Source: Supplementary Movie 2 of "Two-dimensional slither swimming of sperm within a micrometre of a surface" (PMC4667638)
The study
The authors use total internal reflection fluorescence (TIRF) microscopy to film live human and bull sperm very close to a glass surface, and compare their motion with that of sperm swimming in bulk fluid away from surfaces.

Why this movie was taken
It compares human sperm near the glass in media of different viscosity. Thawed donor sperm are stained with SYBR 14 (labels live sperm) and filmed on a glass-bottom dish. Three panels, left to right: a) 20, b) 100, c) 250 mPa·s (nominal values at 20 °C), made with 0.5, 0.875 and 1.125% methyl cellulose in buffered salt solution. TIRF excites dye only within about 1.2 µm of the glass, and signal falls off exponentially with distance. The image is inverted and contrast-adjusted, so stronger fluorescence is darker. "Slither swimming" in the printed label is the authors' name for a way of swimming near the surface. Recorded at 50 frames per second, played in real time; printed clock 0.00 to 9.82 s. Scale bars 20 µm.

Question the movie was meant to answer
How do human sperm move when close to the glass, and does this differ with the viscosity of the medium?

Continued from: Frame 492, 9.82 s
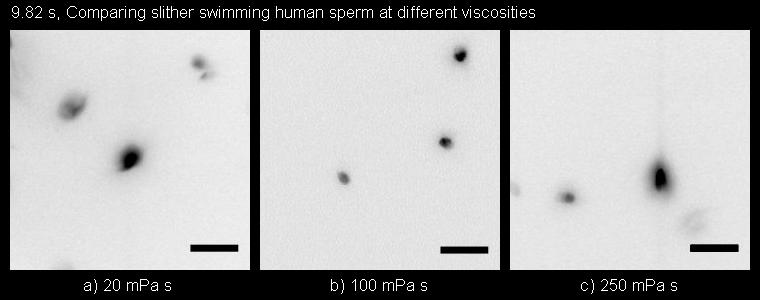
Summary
Human sperm are driven by a dynein-powered flagellum pushing a flat head. SYBR 14 shows the head, and TIRF signal rises as it nears the glass. From 0 to 3 s, motile cells in all three media travelled at about 45–100 µm/s, some with heads held at the surface. Faint lines behind heads (3.06 s, 8.70–9.48 s at 250 mPa·s; about 3.3 s at 20 mPa·s) show that part of the tail also lay there; the line behind the strong head at 9.66–9.78 s bends and swings, so it is a tail, although camera smear may lengthen it in the last two frames. From 4.6 s, heads at 20 mPa·s repeatedly faded, blurred and regained signal without slowing, probably by lifting, rocking or rolling. Cells passed closely without sticking (5.16, 5.74, 8.88–9.02 s). Several followed clockwise curves, mostly at 250 mPa·s. Others crept at 5–20 µm/s despite strong signal, so closeness alone does not produce progress. Each panel joins several recordings (4 to 6), so few cells can be followed for long.

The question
Partly answered. Sperm near the glass swim forward along the surface, with the head, and sometimes part of the tail, within the TIRF layer. This persists at 250 mPa·s. Swimming cells average about 74, 81 and 62 µm/s at 20, 100 and 250 mPa·s, with wide overlap, so a tenfold rise in viscosity costs little speed; the slower cells come mainly from the later 250 mPa·s recordings. Two things do differ. Head signal flickers from frame to frame nearly twice as much at 20 as at 250 mPa·s, with 100 mPa·s overlapping both. Paths are close to straight on average at 20 mPa·s (median turn about 3° per second clockwise, either way) but bend mostly clockwise at 250 mPa·s (about 50° per second). Both fit heads that roll or rock in thin medium and lie flatter in thick medium, but cells within a recording are not independent. With tails rarely visible and no bulk comparison, the movie cannot establish the waveform or a distinct swimming mode.

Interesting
1. Clockwise turning is strongest at 250 mPa·s (9 of 13 swimmers, against 6 of 17 at 20 mPa·s). In bull sperm, rolling keeps paths straight despite an asymmetric beat, and higher viscosity suppresses rolling and produces circling [PMC8387022]; the same may happen here. Confidence is moderate for the bias and low for its cause. Test: track hundreds of cells at upper and lower glass surfaces while scoring rolling; a chiral beat should reverse its sense in a fixed laboratory view.

2. Heads at 20 mPa·s repeated pointed or condensed states about 0.13–0.16 s apart while advancing (8.70–9.02, 9.66–9.78 s). Human sperm near a wall roll at about 8 turns per second in other work [PMC8249298], so rolling is a good candidate. Confidence is moderate that the motion is real, low that it is periodic, since few cycles are seen. Test: film head signal and the whole tail together at several hundred frames per second across viscosities.

3. Strongly labelled heads at 100 mPa·s crept at 5–20 µm/s beside fast cells (8.12–9.48 s). They may be weakly motile after thawing, or adhering. Confidence in the slow movement is high, in its cause low. Test: image their flagella, measure ATP, and compare fresh sperm and non-stick glass.

